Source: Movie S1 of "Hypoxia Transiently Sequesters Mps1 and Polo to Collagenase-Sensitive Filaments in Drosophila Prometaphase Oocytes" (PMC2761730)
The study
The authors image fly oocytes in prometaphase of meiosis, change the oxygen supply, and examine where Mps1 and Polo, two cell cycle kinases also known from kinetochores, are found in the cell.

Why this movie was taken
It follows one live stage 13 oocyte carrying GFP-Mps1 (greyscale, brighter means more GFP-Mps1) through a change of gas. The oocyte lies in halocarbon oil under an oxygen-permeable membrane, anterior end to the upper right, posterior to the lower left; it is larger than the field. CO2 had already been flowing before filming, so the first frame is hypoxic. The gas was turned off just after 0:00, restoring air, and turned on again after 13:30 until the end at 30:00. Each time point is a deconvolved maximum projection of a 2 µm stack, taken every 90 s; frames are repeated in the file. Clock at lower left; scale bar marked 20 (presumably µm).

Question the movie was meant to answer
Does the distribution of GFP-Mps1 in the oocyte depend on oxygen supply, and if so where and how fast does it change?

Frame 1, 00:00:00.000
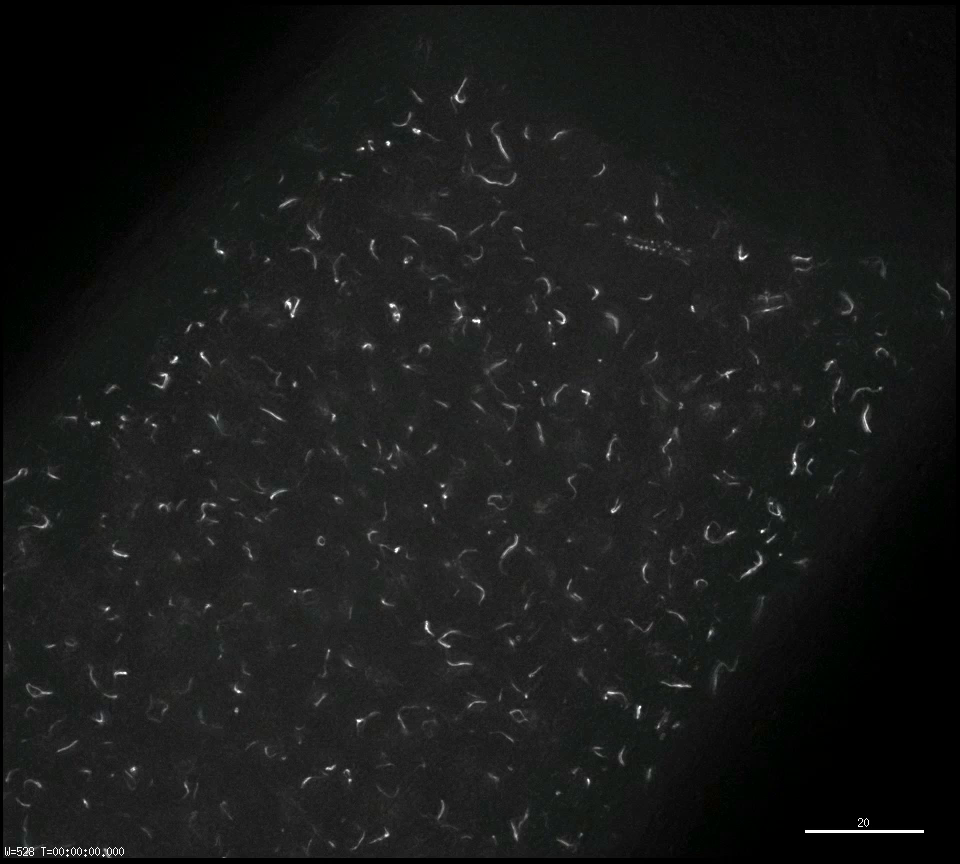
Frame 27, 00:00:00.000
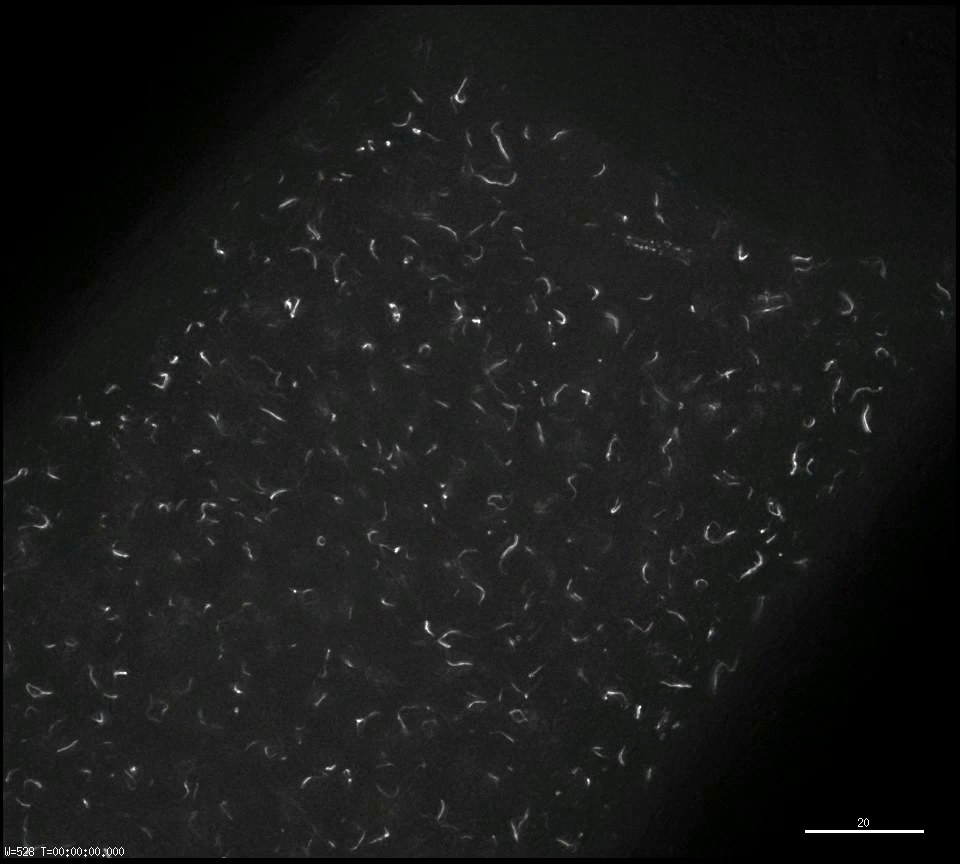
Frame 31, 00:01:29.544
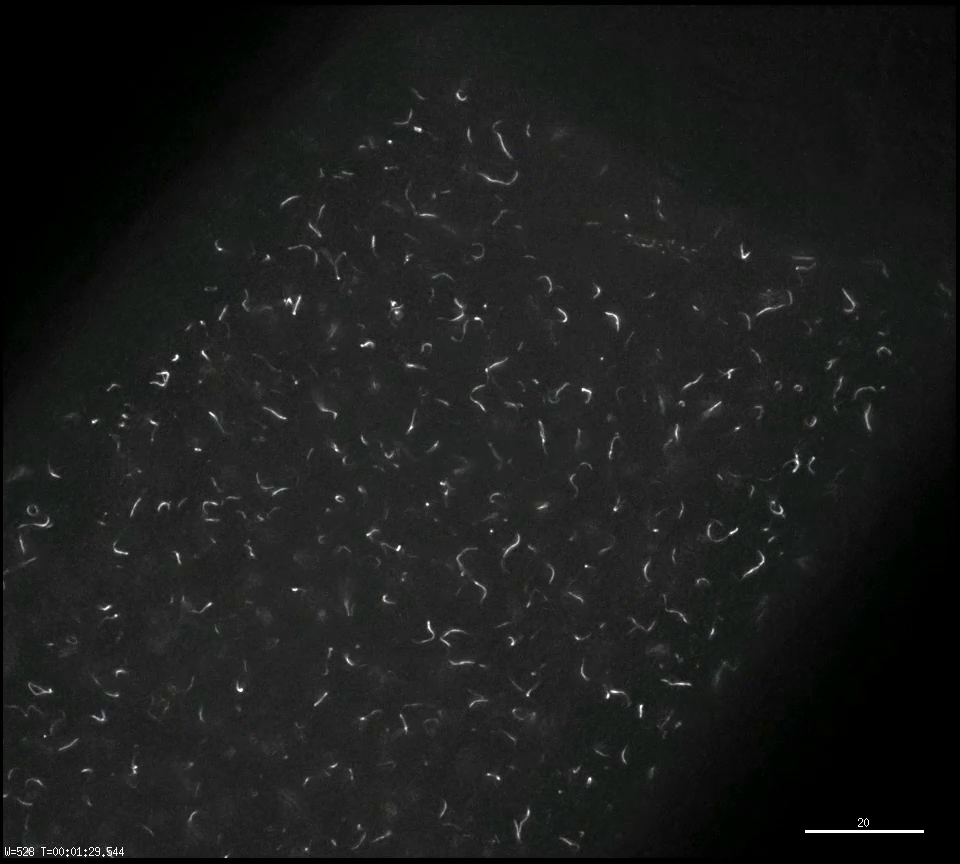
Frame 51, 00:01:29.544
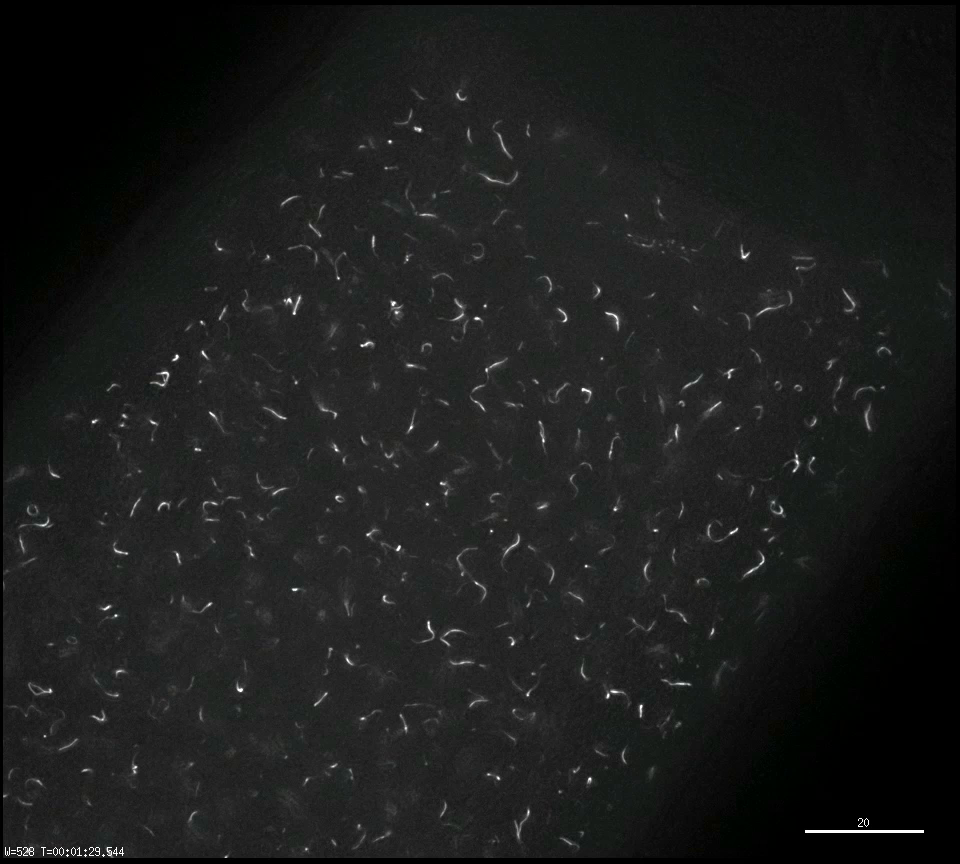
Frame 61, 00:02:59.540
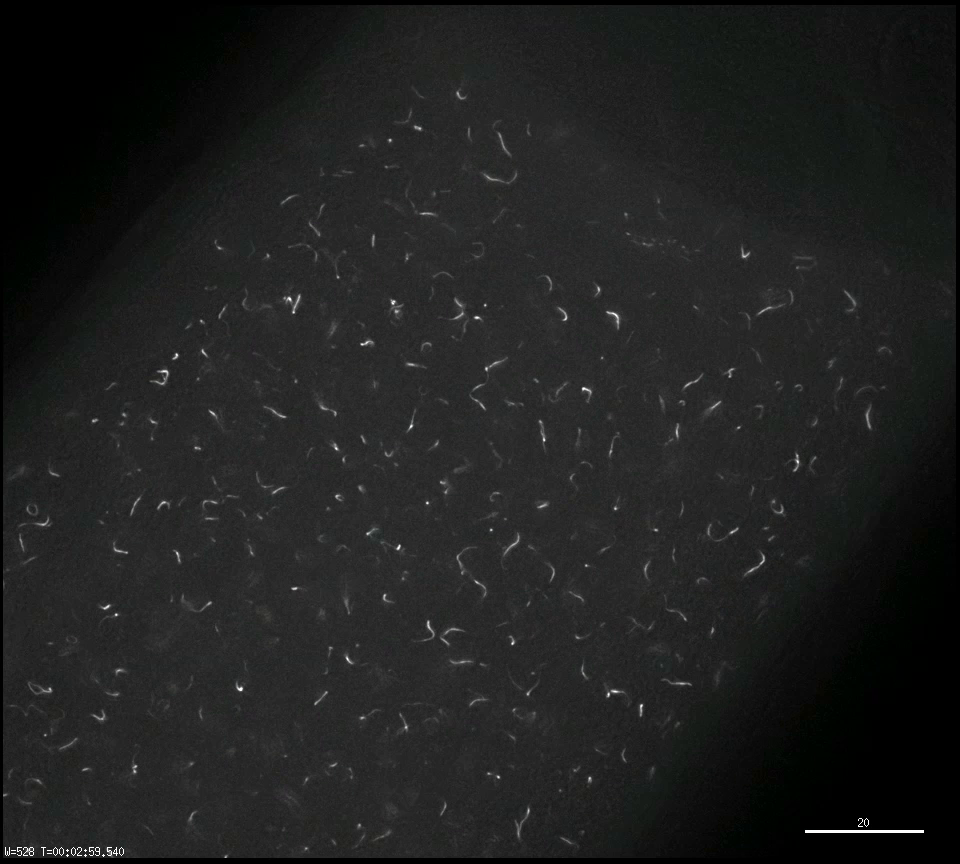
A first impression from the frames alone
Mps1 filaments return to the sites they occupied before, after a period with almost no visible Mps1 there. Seen: filaments at 0:00 fade in place until the cytoplasm is nearly uniform at 12:00-13:30, and after CO2 returns many new assemblies lie where filaments lay at 0:00. My earlier notes put the overlap at about 80% at 22:30 and 57% at 30:00, against 15-18% by chance. Some recover the same hook, rod or ring shape. Inference: the cell keeps a spatial memory that GFP-Mps1 does not show. It could be a lasting scaffold, an organelle surface, or a residual seed too small to see. A simple soluble-to-filament polymerisation switch would not predict this. It would make Mps1 a client that reversibly decorates an existing structure.

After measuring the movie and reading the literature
Vanished Mps1 filaments return to their old places
In one fly egg cell given air, Mps1-coated filaments faded from view, and when oxygen was cut again about two thirds of the returning filaments (149 of 233) lay on old sites; the movie's own authors already reported this and took it to mean that a lasting scaffold remains.

Two things cannot be tested here: whether any structure stays at the sites in air, since only Mps1 is labelled, and whether the return repeats, since the movie holds one oocyte and one cycle.

A living fly oocyte short of oxygen gathers the kinase Mps1 onto hundreds of short cytoplasmic filaments. In air they dim where they lie until the cytoplasm is almost even at 13:30. When CO2 returns, so do filaments, and mostly at their old sites.

The cell drifts and stretches, so laying the first and last images directly over each other shows nothing (correlation 0.002). Shifted eight pixels up and four left, they match (0.25); adding the drifts between time points predicts nearly that shift. After one smooth correction for stretching, 27 of the first 33 returning assemblies and 149 of 233 at 30:00 touch an old site. Decoy patterns fitted in the same way give 22% and 23% on average, at most 35% and 29%. Going the other way, 47% of old sites meet a new assembly, against 15%. Overlapping elongated pairs differ by 18 degrees, against 52 in controls. A compression ghost would sit at zero shift. Counter-evidence: 84 of 233 miss, half the old sites met none, and block by block only 12 of 28 match at 22:30, rising to 27 of 28 at 30:00.

What holds the memory? I favour a lasting core that Mps1 coats and leaves. Residual seeds are the main rival: signal at old sites is clear to 12:00, and marginal from then to 19:30. The movie alone cannot separate them. The paper's electron microscopy, done in hypoxia, shows a dense core, and injected collagenase prevents localisation nearby.

The paper settles novelty. Its abstract says that the filaments reappear in the same locations and that components must persist. Figure 2E overlays this very oocyte before and after, and the text concludes that the scaffolds are static. The finding and its inference are the paper's own; my numbers add controls.

One lead remains. The paper says filaments light up all along their lengths. Here 44 of 52 early spots lengthen, and faint objects at 22:30 are shorter than equally faint fading ones (4.4 against 7.0 pixels, p=0.012). But the difference is gone by 25:30, brighter objects do not show it clearly, fading filaments shorten too, and depth drift is untested. Worm linear elements start as puncta at first assembly, which is suggestive only. Interest is low because the main finding is already reported.

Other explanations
1. Short residual Mps1 seeds that regrow, no full-length scaffold (about 20%). For: residue clear at 12:00 and marginal to 19:30; early spots are compact and 44 of 52 tracked lengthen; sites with more signal at 7:30 recover more often by 24:00 (0.37 top quarter, 0.12 bottom). Against: recovery follows starting brightness (rho 0.43-0.50) more than persistence (0.13-0.39). Seeds could also restore orientation, so the two are not separated.
2. Organelle surface such as yolk or ER (about 5%). For: some rings. Against: mostly rods and hooks; in the paper's EM the membrane seen is not associated with the filament.
3. Codec ghost: rejected; match lies at the drifted position, not zero.
4. Chance overlap, or overlap made by the fit: rejected by 24 refitted decoys at each of three times.
5. Random re-formation after complete dissolution: rejected for most assemblies by the same test; not excluded for the 84 of 233 that miss.

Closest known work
PMC2761730 (source, opened): same observation, same oocyte, same inference. Left as new: only the overlap numbers with controls, plus a weak lead on compact early spots.
PMC13245919 (C. elegans linear elements, passages opened): kinetochore-protein puncta assemble into elongated structures before nuclear envelope breakdown and it cites the fly filaments; it concerns first assembly, and the passages read show no return after dispersal.
PMC6224608 (RZZ filaments; search summary only, not opened): self-assembly of a kinetochore complex, no return to old sites in the summary.

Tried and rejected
Zero-shift comparison (fails because the cell drifts). Codec ghost. Chance overlap, including a refit of every decoy. Residue as proof of persistent GFP-Mps1 after 13:30 (marginal). First overlap script gave no output, rewritten as; the block control cut off in a check was rerun in a check. Movie S2 sharpness trace was not used: bright round granules dominate it.

